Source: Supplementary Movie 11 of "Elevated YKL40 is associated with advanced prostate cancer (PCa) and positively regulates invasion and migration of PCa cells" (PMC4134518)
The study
The authors change the level of YKL40 (CHI3L1), a secreted glycoprotein, in human prostate cancer cell lines and test migration, invasion and growth in soft agar.

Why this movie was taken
It belongs to the invasion assays on LNCaP cells treated with siRNA. Movies 11 and 12 are the pair comparing scrambled control siRNA with YKL40 siRNA (siYKL). From the order of the other pairs this is probably the scrambled control, but neither the file nor its caption says so. Cells on a Matrigel-coated 96-well plate were scratched with a wound maker, then covered with more Matrigel (1 mg/ml). One field is shown, filmed in an Incucyte imager at 10×, one image every 2 h; printed clock day 0 0:00 to day 2 0:00. No fluorescent marker is described. The dark side areas and paler central band appear to be a software overlay of the starting wound; the paper does not explain the shading. Scale bar at lower left, hard to read (probably 300 µm).

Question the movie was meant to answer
Do the cells enter the Matrigel-filled wound over two days, from where, and how far?

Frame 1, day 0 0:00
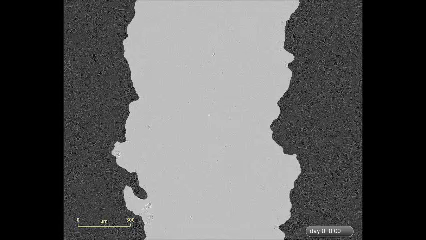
Two sheets of LNCaP prostate cancer cells face each other across a fresh wound, with Matrigel beneath and, according to the protocol, filling the gap. Matrigel is a basement-membrane gel rich in laminin and collagen IV, so cells entering it must grip the matrix through integrins, push out actin-driven protrusions, and squeeze through the gel or digest it with proteases. In other work, LNCaP cells are only modestly invasive; PC3 cells had a higher basal invasion than LNCaP or DU145 (PMC4069277). YKL40, a chitinase-like glycoprotein without enzymatic activity, is secreted and can bind matrix components and cell-surface proteins (PMC12892814); the siRNA pair asks whether LNCaP invasion depends on it. This field is probably the scrambled control, in which YKL40 should be intact.

At time zero the cells have not yet had time to invade. The gap averages roughly 0.9 mm if the bar is 300 µm. It holds no obvious spread cells, but it is not quite empty: a small loose cluster already lies in the gap below the narrow tongue, up to about 50 µm from the sheet, and a little bright material sits in the deep notch. These are probably cells the wound maker left behind. Both margins are ragged, with lobes and notches, probably because the weakly attached sheet tore in patches, so these projections are the starting shape and not invasion. The shading hides individual cells behind the margins, so invasion will be judged by cells appearing beyond this outline.

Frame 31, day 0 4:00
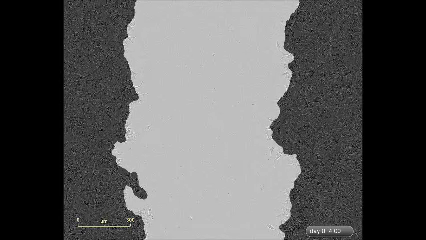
Cells at both wound edges have begun to push into the Matrigel. Within 2 h, fine cell texture shows beyond the starting outline at a few places, and by 4 h it fringes more of both margins. It is clearest at the tip and lower flank of the large lobe, where thin, angled processes reach a few tens of micrometres, roughly one cell length. The outline itself has not moved, which supports reading it as a fixed record of the starting wound.

This onset is too quick for cell division to explain. Edge cells freed from their neighbours are probably extending actin-based protrusions and gripping laminin through integrins, although elastic relaxation of the torn sheet could add to the early advance. Whether they are digesting gel or slipping along the coated floor cannot be seen. The front is patchy, and the middle of the gap still holds only specks, so entry comes from the margins. Some material near the lower margin below the tongue was already there at the start.

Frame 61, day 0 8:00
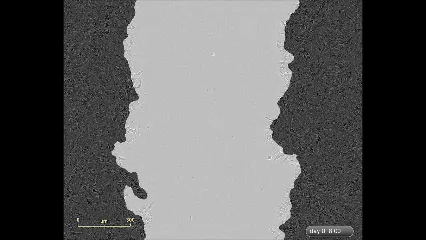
The invading front is broadening along both margins more than it is deepening. Edge cells now extend fine processes from stretches of margin that were nearly bare at 4 h, and the fringe has thickened around the notches and just above the large lobe's opposite bay. Most of it still lies within about 30–60 µm of the starting outline, assuming a 300 µm bar, so net advance is only a few micrometres per hour.

The cells under the large lobe show why progress may be slow: their slender, angled processes are distinct at 6 h, but by 8 h they have changed shape and a compact, bright body sits at the outer end. This fits repeated extension and withdrawal, with cells probing the gel before an adhesion holds. The compact body could be a cell that has retracted, rounded for division or loosened its grip; one frame cannot decide. The middle of the gap remains free of spread cells.

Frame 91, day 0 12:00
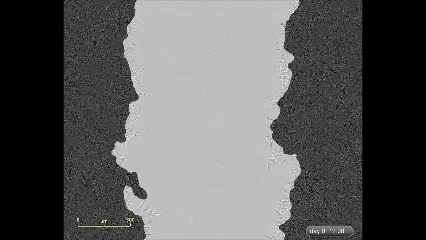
The edge cells are turning early probing into longer, more directed protrusions. Below the tongue, cells now extend slender, branching processes into the gap, the farthest about 110 µm beyond the starting edge if the bar is 300 µm. Part of that reach is a head start, because a loose cluster lay in the gap there at time zero, up to about 50 µm out, and a separate body already stood beyond the fringe at 10 h. In the same interval cells occupy most of the pocket between the tongue and the sheet, probably because they enter it from several walls at once. Similar spikes point inward from the lower part of the opposite margin, and the fringe has thickened along much of both edges.

Under the large lobe, the compact, bright body was short-lived: by 10 h a mesh of processes occupies its place, and by 12 h a curved process extends farther out. This favours a cell that rounded temporarily and respread, though division remains possible since no daughters can be resolved.

Elongation toward open gel suggests actin-driven extension held by more stable integrin adhesions, with the cell bodies probably following. Most invaders still adjoin the margin, and the central gap remains unoccupied, so a few leading sites are outpacing a slow, broad front.

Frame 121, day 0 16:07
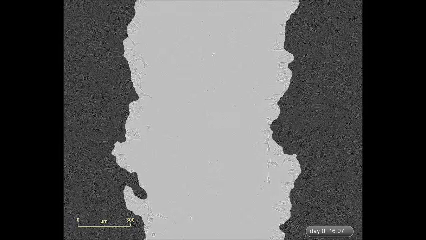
The most advanced cells are now starting to move as bodies rather than only reaching with processes. Under the large lobe, the curved process seen at 12 h gives way by 14 h to a compact, elongated body at its outer end. By 16 h a similar body lies roughly 40 µm farther on, assuming a 300 µm bar, with a textured cluster behind it. This fits a cell gathering its body into a leading process, probably by actomyosin contraction against held adhesions, with a second cell following. Division of one cell could give the same picture. Its path runs across the mouth of the bay, from the lobe toward the lower margin, so this displacement adds no depth into the gap.

Below the tongue, the long branched processes have shortened into broken texture, and its outermost pieces now lie about 30 µm farther into the gap. This suggests turnover of protrusions rather than retreat. Elsewhere the fringe deepens only slightly, with one new horizontal process on the lobe-bearing margin. The central gap remains unoccupied.

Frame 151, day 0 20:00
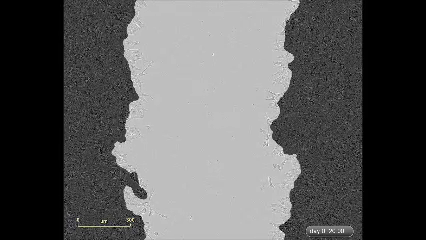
The leading cells are now behaving as individuals that elongate, shorten and turn, so much of their movement adds no depth. Under the large lobe, the outermost body stretches into a spindle by 18 h, then shortens and bends by 20 h with almost no net displacement. It lies apart from its neighbours, as if it has lost contact with the sheet. The cluster behind it drifts roughly 45 µm back toward the margin, assuming a 300 µm bar, which weakens my earlier idea of a second cell following. Nearer the lobe tip, a long process parallel to the edge also gives way to compact texture. Adhesions that form and release without a steady front–rear polarity could explain this.

Elsewhere, edge cells keep reaching inward: a slender angled process on the upper opposite margin now extends about 120–130 µm, and branched processes fan out above the lobe. The reach below the tongue is little changed, and the central gap remains empty.

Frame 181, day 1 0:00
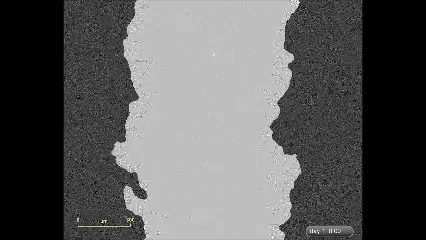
At the halfway point the broad front is still deepening behind leading tips that have gained less. Since 20 h the fringe has advanced by about 15 µm on both margins (300 µm bar assumed), one of the quicker spells so far. On the upper part of the margin opposite the lobe, the slender process keeps its tip at about 130–140 µm, and a second, nearly horizontal process now meets it in a V. Below the tongue, the broken outer pieces have become a more continuous strand with almost the same reach. Such persistent tips suggest adhesions that have stabilised, and a second process converging on the first could mean following a track already opened in the gel, or one cell branching.

The lobe side remains more changeable. Near its tip, compact texture re-elongates into a diagonal process by 24 h, and above it another process reaches about 130 µm. Beneath the lobe, the spindle loses its distinct outline in a mesh of processes, so its separation from neighbours was brief or only apparent.

Roughly 570 µm still separates the leading tips, and the central gap remains unoccupied.

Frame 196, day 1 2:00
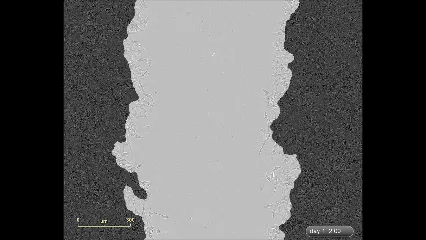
Edge cells are remodelling their protrusions over these 2 h without gaining depth. On the upper part of the margin opposite the lobe, the two processes that met in a V have broken up into short, granular texture, although its outer limit has hardly receded. This weakens my reading of those tips as stabilised adhesions: the ground is held, but the individual processes are not. Above the lobe, the inward-pointing process has shortened by roughly 20 µm (300 µm bar assumed). By contrast, the diagonal process near the lobe tip and the strand below the tongue keep their reach, so some attachments last longer than others.

Under the lobe, the upright process has given way to a compact, bright body among short processes. A cell has probably retracted and thickened there, either by losing adhesion or by rounding for division; a respread cell or two daughters in later frames would help decide. The central gap remains unoccupied.

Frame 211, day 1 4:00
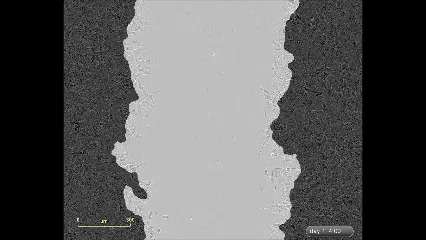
The edge cells are extending again after the previous lull, and the compact body under the lobe has probably respread. Its place is now taken by a bent process, one arm of which runs back toward the margin past a small rounded body, though compression may exaggerate the right angle. No adjacent daughter pair appears, which favours temporary retraction over division without excluding it. Another compact body now sits close to the lobe's lower flank, over 100 µm away (300 µm bar assumed). That is too far to be a likely daughter at the speeds seen here, so a different edge cell has probably contracted.

Above the lobe, the inward process regains the length it had lost and slightly more. Opposite it, slender processes reappear from the granular fringe and near the adjacent notch. Repeated actin-driven extension from the same sites suggests local footholds outlast individual protrusions. The strand below the tongue fragments but keeps its reach, and the central gap stays unoccupied.

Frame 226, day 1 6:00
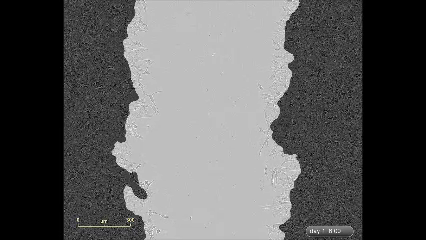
At least one edge cell now seems to be carrying its body forward instead of only reaching. Above the lobe, the long inward process is replaced by a short, compact body centred near its former tip, with its far end roughly 25 µm farther into the gap (300 µm bar assumed) and little visible link to the fringe behind. This fits a cell that held its front adhesions, contracted and released its rear, although a thin tail could be unresolved. Unlike the earlier shift under the lobe, this one adds depth.

The compact body on the lobe's lower flank is no longer distinct, so that cell has probably respread. Beneath it, the bent process has become a bright, upright body among fine processes, another brief reshaping without advance.

On the opposite margin, cells by the notch extend longer, diverging processes. The strand below the tongue becomes more continuous at the same reach, showing again that some footholds persist. The central gap remains unoccupied.

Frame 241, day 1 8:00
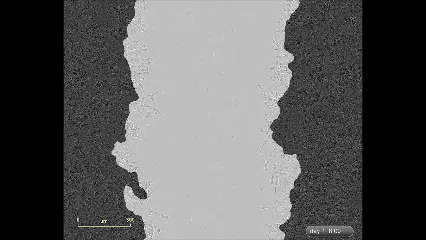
The cell under the lobe that had thickened into a bright, upright body has changed shape again, and this time division is a stronger possibility. Two slender, nearly parallel bodies now lie roughly 35 µm apart (300 µm bar assumed) where there was one, with a third piece just below. This would fit two daughters respreading, but also one cell flattening so that only its edges stand out, or neighbours moving in. Their upright orientation adds no depth.

Above the lobe, the compact body keeps its forward position, which supports my reading that this cell moved its body. Slender processes now point toward it from the fringe, perhaps from cells following, although its own tail could look similar.

Opposite, a diagonal process from the cells by the notch extends about 25 µm farther into the gap, and a near-horizontal process low on the lobe-bearing side also lengthens. The diagonal process at the lobe tip and the strand below the tongue hold their reach. The central gap remains unoccupied, with roughly 520 µm between the leading tips.

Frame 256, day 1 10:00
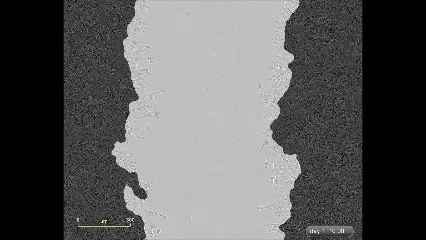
The cells beside the notch, opposite the lobe, are still extending. Their near-horizontal process is now a distinct curved branch reaching about 20 µm farther into the gap (300 µm bar assumed), and the diagonal arm from the same fork ends in thicker texture. Cell body or cytoplasm has probably moved into that arm, though more branching would look similar.

Under the lobe, the two upright bodies remain in place, which makes one flattened cell less likely. One is now compact and bright while the other stays slender, so they could be daughters or simply neighbours. The outermost body above them has also shortened and rounded. Several cells here are contracting without advancing, perhaps because their adhesions are weak.

Above the lobe, the forward body holds its place while several near-parallel processes fill in beside it to a similar depth. Neighbours are probably catching up rather than following one track. The lobe-tip process and the strand below the tongue roughly keep their reach, and the central gap remains unoccupied.

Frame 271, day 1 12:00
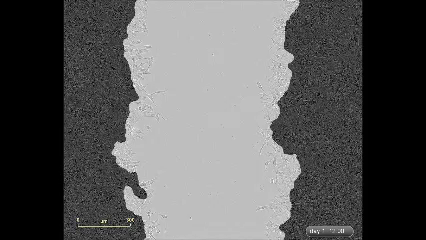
The cells under the lobe are reshaping again without gaining depth. The outermost body, rounded at 10:00, has respread into angled, branching processes in nearly the same place, so its contraction was temporary. Below it, the bright compact body stays put, but its slender neighbour is no longer distinct. That neighbour may have flattened or rejoined the mesh, and no stable daughter pair has emerged, so the case for division is weaker.

Above the lobe, the forward cell keeps its front position but now stretches into a diagonal process. The parallel processes beside it break into shorter texture without losing depth, so its neighbours hold the ground they have gained even though individual processes do not last. Low on the same margin, the near-horizontal process tilts with little added reach.

Opposite, more processes fill the upper fringe and the fork by the notch holds its reach, whereas the strand below the tongue fragments again. Protrusions are turning over faster than the front advances, probably because few adhesions last long enough to pull bodies forward. The central gap remains unoccupied.

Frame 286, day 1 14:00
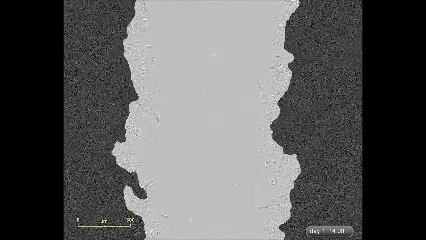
The leading cells are mostly contracting where they stand, so this interval again brings reshaping with little new depth. Beside the notch, the diagonal arm's fine end has become a short, thick body, and the near-horizontal branch has pulled back by roughly 20 µm (300 µm bar assumed). The thickening supports cell body or cytoplasm having moved into that arm, although a retracting process could also bunch up there.

Under the lobe, the outermost cell's angled processes have drawn into a compact, ring-like outline, and the bright body below is now rounder, close to where it was. Rounding could mean weakened adhesion or preparation for division; no daughter pair is visible.

At the lobe tip, loose texture has consolidated into a second slender process that diverges from the persistent diagonal one, probably new actin-driven extension from an established foothold. Above the lobe, the forward cell keeps its reach, and the low near-horizontal process straightens without clear gain. The central gap remains unoccupied.

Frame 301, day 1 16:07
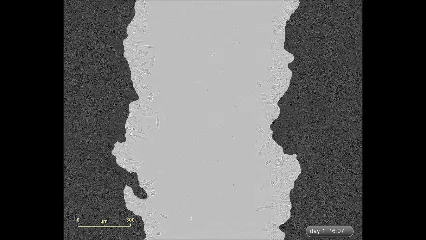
The forked cell beside the notch has drawn itself in, while two other leading cells look more like bodies that have moved into the gel. At the fork, the near-horizontal branch has withdrawn by roughly 50 µm (300 µm bar assumed), the arm below it is also gone, and a compact, bright-edged body sits at the branch point. Losing both arms at once suggests a whole cell contracting, either by releasing its adhesions or by rounding for division. Thin retraction fibres could remain unresolved.

Above the lobe, the forward cell has drawn its diagonal process into a compact body at the former tip, with little visible link to the fringe. Contraction toward front adhesions that hold, with the rear letting go, would explain this, and it is the second time this cell has done so. Farther along beyond the notch, the thick body has stretched into an isolated spindle. That favours a cell having moved out along the diagonal arm over a process simply bunching up, but the spindle lies along the margin and adds no depth.

Under the lobe, the ring-like outline shrinks and the round body loses contrast in place; neither yields a clear daughter pair. The lobe-tip and low near-horizontal processes keep their reach, and the central gap remains unoccupied.

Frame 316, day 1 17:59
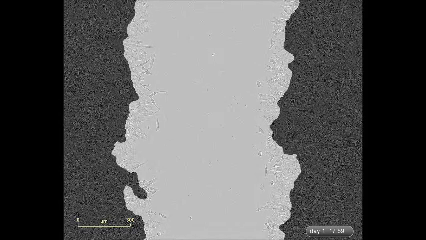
The leading cells keep switching between a stretched and a compact form, mostly without losing ground. Beside the notch, the cell that had drawn in at the fork is spread again: the near-horizontal branch is back at its former full reach, roughly 80 µm beyond the body (300 µm bar assumed), and a second arm again runs obliquely below it. Regaining this in 2 h, in nearly the same fork, is far faster than the front's few micrometres per hour. It suggests respreading along a track or retraction fibres left behind; two daughters spreading along the two arms cannot be excluded.

At the lobe tip, the diagonal process that has held its reach since about day 1 0:00 is now a compact, bright body at what was its outer end. A cell has probably contracted toward front adhesions that held, as the forward cell above the lobe did earlier, though rounding for division would look the same at this stage.

Under the lobe, the ring-like body is replaced by a slender, upright spindle some 40 µm away. This fits respreading without division, but it lies along the margin and adds little depth. The round body below regains contrast in place. The isolated spindle beyond the notch and the forward cell above the lobe stay put, and the central gap remains unoccupied.

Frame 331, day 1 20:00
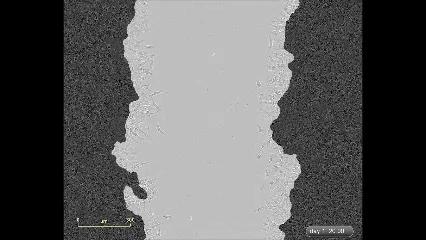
The cell that compacted at the lobe tip has opened out again, and its depth is held. Where there was one bright body, two slender pieces now lie end to end in a diagonal line about 80 µm long (300 µm bar assumed). One cell respreading with a thin middle would look like this, but so would two daughters separating after mitotic rounding, so division remains open here. Beside it, a neighbour has spread from a small body into an angular one, with little gain.

Opposite, the isolated spindle beyond the notch has swung from lying along the margin to pointing obliquely into the gap, its far end perhaps 25 µm deeper. It has probably formed a new front adhesion, turning sideways movement into modest invasion. The near-horizontal process nearby keeps its regained reach.

Under the lobe, the upright spindle breaks into fainter texture and the round body stays put, again without daughters. The forward cell above the lobe holds its position. The central gap is unoccupied, just under 500 µm wide between the leading tips and wider elsewhere.

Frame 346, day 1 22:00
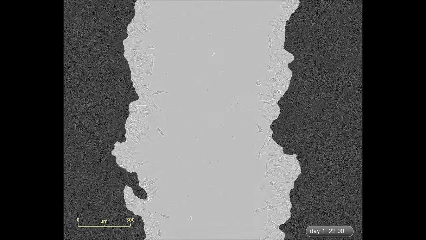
The leading cells are stretching again behind the positions they already hold, so the front gains almost no depth. At the lobe tip, the inner of the two end-to-end pieces lengthens back toward the margin, extending the diagonal line from about 80 to more than 100 µm (300 µm bar assumed), while the outer piece stays put and becomes more upright. The line nearly restores the earlier diagonal process, which fits one cell respreading between a held front adhesion and the sheet. The pieces still look separate, however, so two daughters, or a cell trailed by a neighbour, remain possible.

Opposite, the spindle beyond the notch has become more compact but keeps its oblique direction and depth, supporting a front foothold that has held. The near-horizontal process nearby keeps its reach, while the diagonal arm below it is fainter. The strand below the tongue becomes more slender and tilts without advancing.

Under the lobe, the round body stays in place with no daughters. The forward cell above it also stays put. The central gap remains unoccupied, a little under 500 µm wide at its narrowest.

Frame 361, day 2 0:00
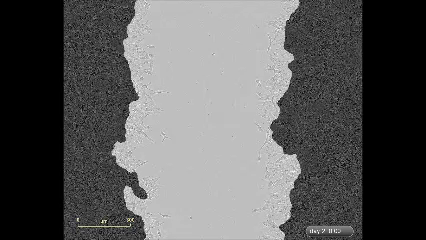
After two days, LNCaP cells have entered the gel from both margins but have not bridged the wound. The fringe mostly reaches about 90–200 µm from the starting edge, about 135 µm on average (300 µm bar assumed). The advance was not steady: roughly 2.7 µm/h on the first day and 1.5 µm/h on the second. About 620 µm of gap stays open on average, and about 450 µm at its narrowest.

The clearest change is beyond the notch, where the compact oblique cell lies about 20 µm deeper, roughly 220 µm from its starting margin, and has put out several short processes. Its body has probably moved on a held front adhesion, and the new arms suggest it is probing for another direction. Low on the lobe-bearing margin, the near-horizontal process continues a slow creep that has added about 70 µm since day 1 0:00, so at least one site keeps advancing instead of only turning over.

Under the lobe, fine crossing processes replace the round body, favouring respreading over division, though daughters could be unresolved. The lobe-tip line and the strand below the tongue roughly keep their reach.

Invasion here is mainly protrusion turnover with slow net gain and occasional body advance. Whether it depends on YKL40 needs comparison with the paired movie.

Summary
LNCaP cells at a wound edge enter laminin-rich Matrigel by extending slender processes, probably actin-driven and integrin-anchored, and only occasionally bringing their bodies along. At clock day 0 0:00 two ragged margins face a gap of about 0.9 mm (300 µm bar assumed) with no spread cells in it, though a few loose cells lie close to one margin. By 4:00 processes fringe several stretches of both margins, too soon for division to explain. By day 0 20:00 the fringe averages roughly 80–90 µm deep, and by day 1 6:00 about 100–110 µm.

From then on, leading cells mostly stretch, round and respread near ground already won, while the broad front gains slowly. Individual processes last hours, whereas some sites, such as the lobe tip, stay occupied for a day. Clear body advances are few: one above the lobe around day 1 6:00, another beyond the notch between day 1 14:00 and day 2 0:00. A process low on the lobe-bearing margin creeps forward about 70 µm during the second day. At the end most of the fringe reaches about 90–200 µm and the centre is empty. Rounding never yielded a clear daughter pair, although division stays open at the lobe tip and at the fork beside the notch.

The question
The cells do enter the wound, from both margins, and they do not close it. Day 0 0:00 against day 2 0:00 shows this best: the fringe reaches about 135 µm on average, the farthest cell lies about 220 µm from its starting edge, and about 620 µm of gap remains on average, 450 µm at the narrowest. Day 0 4:00 shows the onset and day 0 20:00 and day 1 6:00 the progress. No spread cells appear in mid-gap, so margins are the source, apart from the loose cells below the tongue.

The answer is clear for entry and origin but partial for distance, because the scale is assumed, and for mechanism, because gel penetration cannot be told from movement along the coated floor. The paired movie 12 advances equally fast on the first day but less on the second, and its cells end about 100 µm in. That is the direction expected if this field is the control and YKL40 aids invasion, but neither file states its treatment and each is one field, so it is not evidence of YKL40's role by itself.

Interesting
First, the bay under the large lobe fills to roughly 200 µm, whereas the lobe tip gains only about 75 µm, so this front straightens. The pocket behind the tongue and the deep notch also fill early. Cells may enter a bay from several sides, or edge tension may favour concave regions: in cultured epithelial gaps, recessed stretches of the sheet advance faster than protruding ones, with a stronger actomyosin cable there (PMC4510701). I am confident of the pattern at this bay and unsure of the cause; along the opposite margin as a whole the trend is weak. Wounds of defined curvature, with and without myosin inhibition, would test it.

Second, footholds outlast individual processes: the forward cell above the lobe changes shape for about 18 h without losing its position, and the fork beside the notch is lost and then restored in nearly the same shape within 2 h. Local adhesions, retraction fibres or softened gel may persist there. I am fairly sure of the persistence. Paxillin-GFP with quenched-fluorescent collagen IV, plus integrin or protease inhibition, would separate these.

Third, the front slows: about 2.7 µm/h until day 1 0:00, then about 1.5 µm/h. Movie 12 runs at the same 2.7 µm/h at first and then at 0.8–0.9 µm/h, so the two fields part only on the second day. Whatever differs between them may act on keeping invasion going more than on starting it. Sheet relaxation could add to the first hours but hardly to a whole day; gel resistance, fewer free edge cells or differences in cell number could limit the second. I am fairly sure of the slowing in these two fields and have low confidence in the cause. Nuclear tracking in labelled replicate wells, with a proliferation block, varied gel density and YKL40 added back, would help.

